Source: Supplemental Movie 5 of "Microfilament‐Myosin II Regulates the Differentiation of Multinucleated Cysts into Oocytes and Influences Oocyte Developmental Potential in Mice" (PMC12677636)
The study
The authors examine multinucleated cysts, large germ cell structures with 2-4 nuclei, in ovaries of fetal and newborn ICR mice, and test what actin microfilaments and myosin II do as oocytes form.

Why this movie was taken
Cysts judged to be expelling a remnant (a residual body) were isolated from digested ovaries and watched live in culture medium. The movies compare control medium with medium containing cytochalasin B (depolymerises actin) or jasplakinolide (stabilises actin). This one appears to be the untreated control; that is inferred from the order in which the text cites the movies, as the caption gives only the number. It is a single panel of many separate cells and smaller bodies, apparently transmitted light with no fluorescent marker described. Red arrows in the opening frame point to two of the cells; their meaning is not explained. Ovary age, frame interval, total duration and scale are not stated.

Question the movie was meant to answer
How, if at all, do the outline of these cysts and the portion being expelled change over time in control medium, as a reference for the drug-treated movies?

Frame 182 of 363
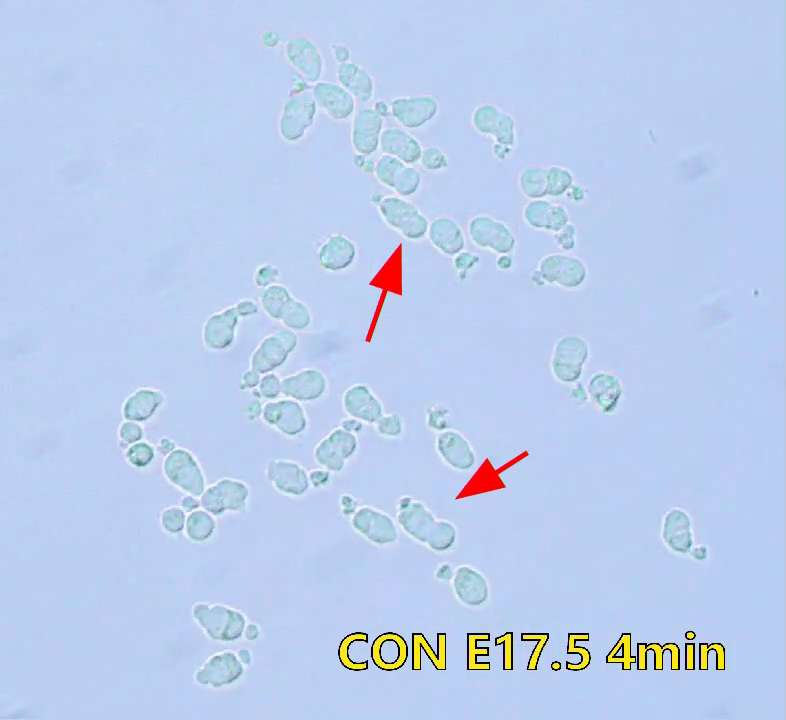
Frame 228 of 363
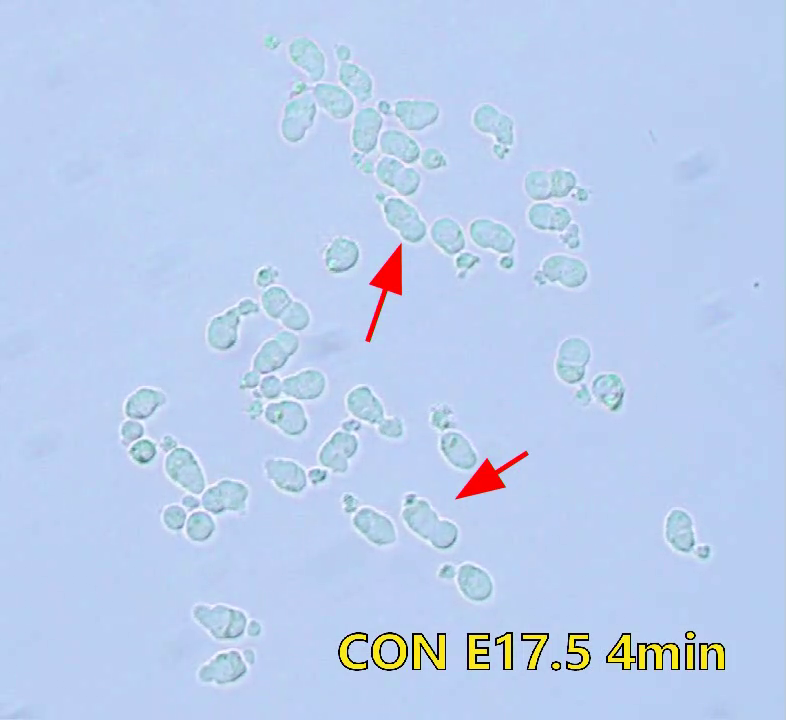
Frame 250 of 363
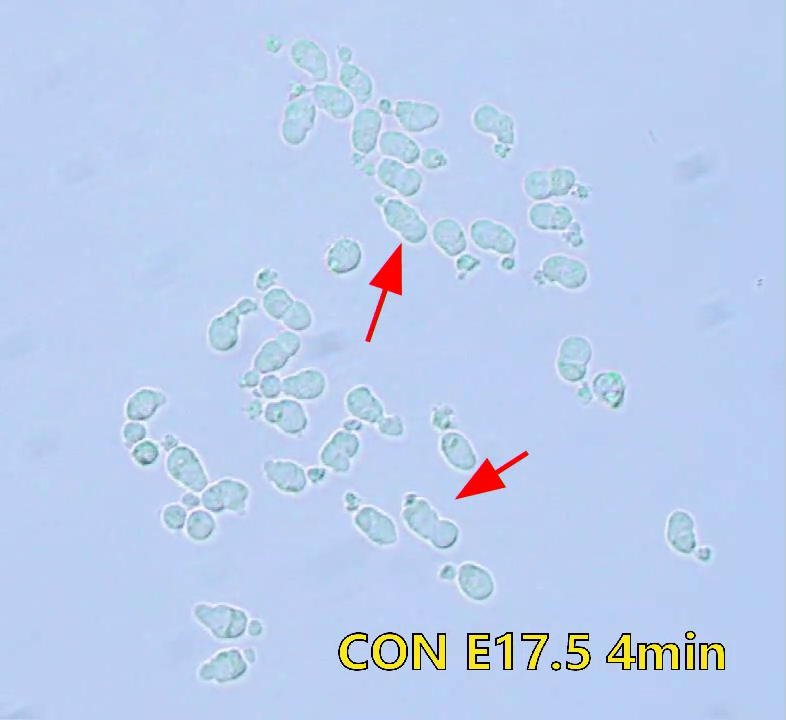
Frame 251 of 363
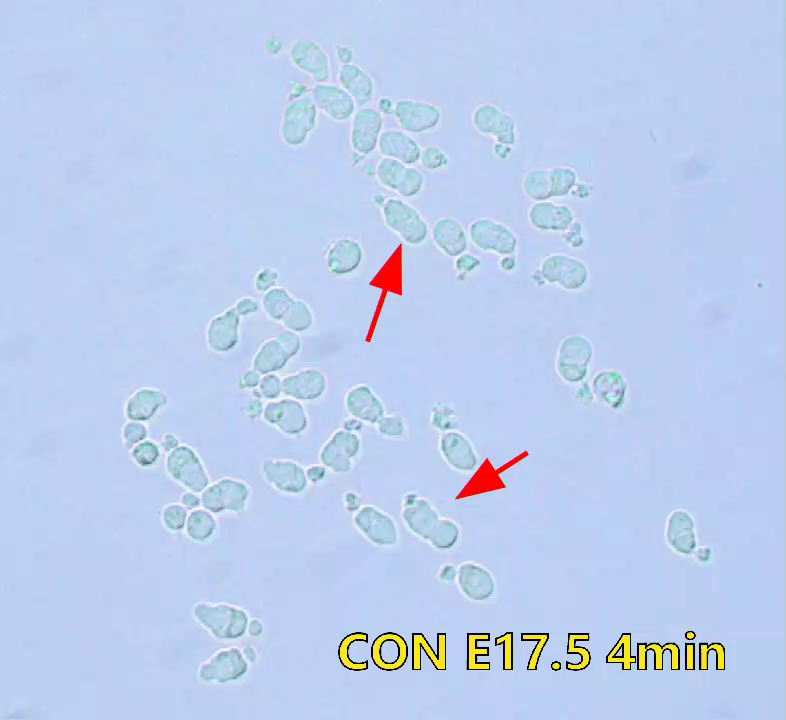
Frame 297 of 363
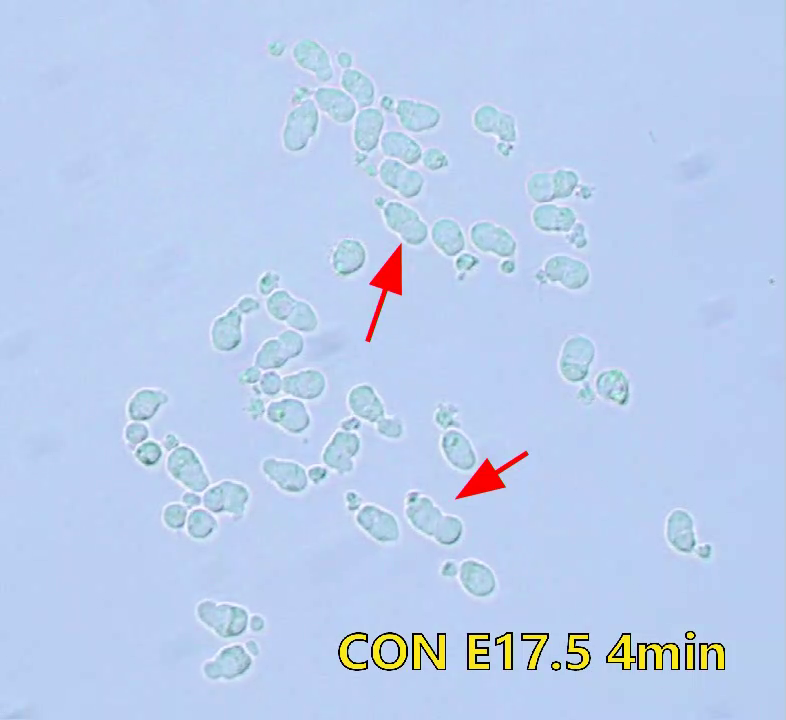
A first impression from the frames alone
The control reads as one forward progression only if the second half is placed before the first. Seen: almost every cyst jumps in position and outline between 181 and 182. Frame 363 nearly matches frame 1, and the slow drift of the cells continues from 363 into 1. The fixed arrow tips sit off their cysts just after the cut and come close to them by 363 and 1. Inference: two clips of nearly equal length were joined in reverse order. Played as supplied, lobed cysts seem to revert suddenly to ragged forms, so the apparent direction of expulsion in the reference movie depends on the order. The unchanged '4min' label hides this.

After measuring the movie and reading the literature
Control movie's two halves are joined backwards
In the untreated reference movie of mouse egg-precursor cysts, all 30 tracked spots jump at the midpoint and match up again only if the second half is placed before the first, so the movie was almost certainly assembled in the wrong order.

Two tests could not be run: there are no acquisition timestamps, and pixels cannot prove that each clip plays forwards. What follows establishes which frames adjoin; the editing cause is inferred.

The movie is the untreated reference for the claim that fetal mouse cysts keep their expelled portion unless actin is disturbed. Between frames 181 and 182 the cells jump and change outline together. I followed 30 points on cysts and round cells. In 30 of 30 the step from the last frame to the first is smaller than the step at the cut (median 2.1 against 18.8 px), and in 30 of 30 the jump opposes the drift. Rightward drift continues in both halves in 28 of 30; vertical drift agrees in only 22. With position removed, shape at 363 matches 1 better than 181 matches 182 in 30 of 30. Sorting frames by shape alone prefers the swapped order in 27 of 30, with two leaning the other way and one tied. A free speck moves to the border through 182-363, continues in frame 1 and leaves.

Two measurements went against this reading. The whole-frame difference is nearly as large at the wrap as at the cut, and background smudges match better across the cut. The second is a codec effect: 89% of background pixels are copied unchanged across the cut, but only about a third at the wrap and at 250/251, a refresh inside one clip.

In the two drug movies the same tests find small, continuous steps at 181 and 175 and a large break from end to start, the opposite of the control. All three look like two joined clips; only the control is out of order. I put reversed joining at 95%.

The consequence is modest. A viewer sees some lobed control cysts revert abruptly to less lobed forms, which resembles the retraction the paper reports for cytochalasin B only. In the corrected order I count, by eye, 5 of 30 points gaining or separating a lobe, 1 losing a furrow, 1 redistributing its lobes and 23 without clear change. My outlines failed at furrows, so this is a reason to recount, not a result, and it does not overturn the paper's conclusion.

The passages read do not mention the join, none of the ten figure files shows these movies, and I found no correction. It is an editing artefact worth telling the authors about, not new biology.

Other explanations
1) Stage or field jolt at 181/182: background smudges shift 0 px there in 4 of 4 patches (the codec copying in a check makes this consistent rather than independent proof), and a jolt would not make 363 match 1 in 30 of 30. <2%. 2) Medium jolt or sudden real retraction: speck and round cells jump in one frame, and the later state would have to resume at frame 1. <1%. 3) Cells wander back to the start: rightward drift in both halves in 28 of 30. <1%. 4) Whole sequence time-reversed (181 to 1, then 363 to 182): same adjacency, not excluded by pixels, 2-3%. 5) Compression step: 250/251 is one, and it refreshes background (31% copied) whereas 181/182 does not (89% copied) and moves the cells.

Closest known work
PMC12677636 (opened in passages): same movie used as control; the reversed join is not mentioned in what I read, and that is what is left as new. PMC12796176 (opened in passages): live imaging of cultured mouse ovaries from 17.5 dpc over 162 h at 1.5 h intervals, reporting oocyte deformation and that most cyst-like structures are assembled from separate oocytes; it does not concern isolated cysts over minutes or movie order. PMC9708067, PMC8249907 (search openings only): germline cysts and bridges. PMC7946876 (search opening only): correction of supplementary movies in an unrelated paper.

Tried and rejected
Automatic outlines leaked or split at furrows, so no neck or solidity numbers are used. Whole-frame difference barely separates wrap (2.62) from cut (2.94). Direct template matching across the cut is weak (median 17.2 px, r 0.62) because outlines differ. Background smudge matching favoured the cut but reflects codec copying. Searches for comparable splice errors found nothing relevant.

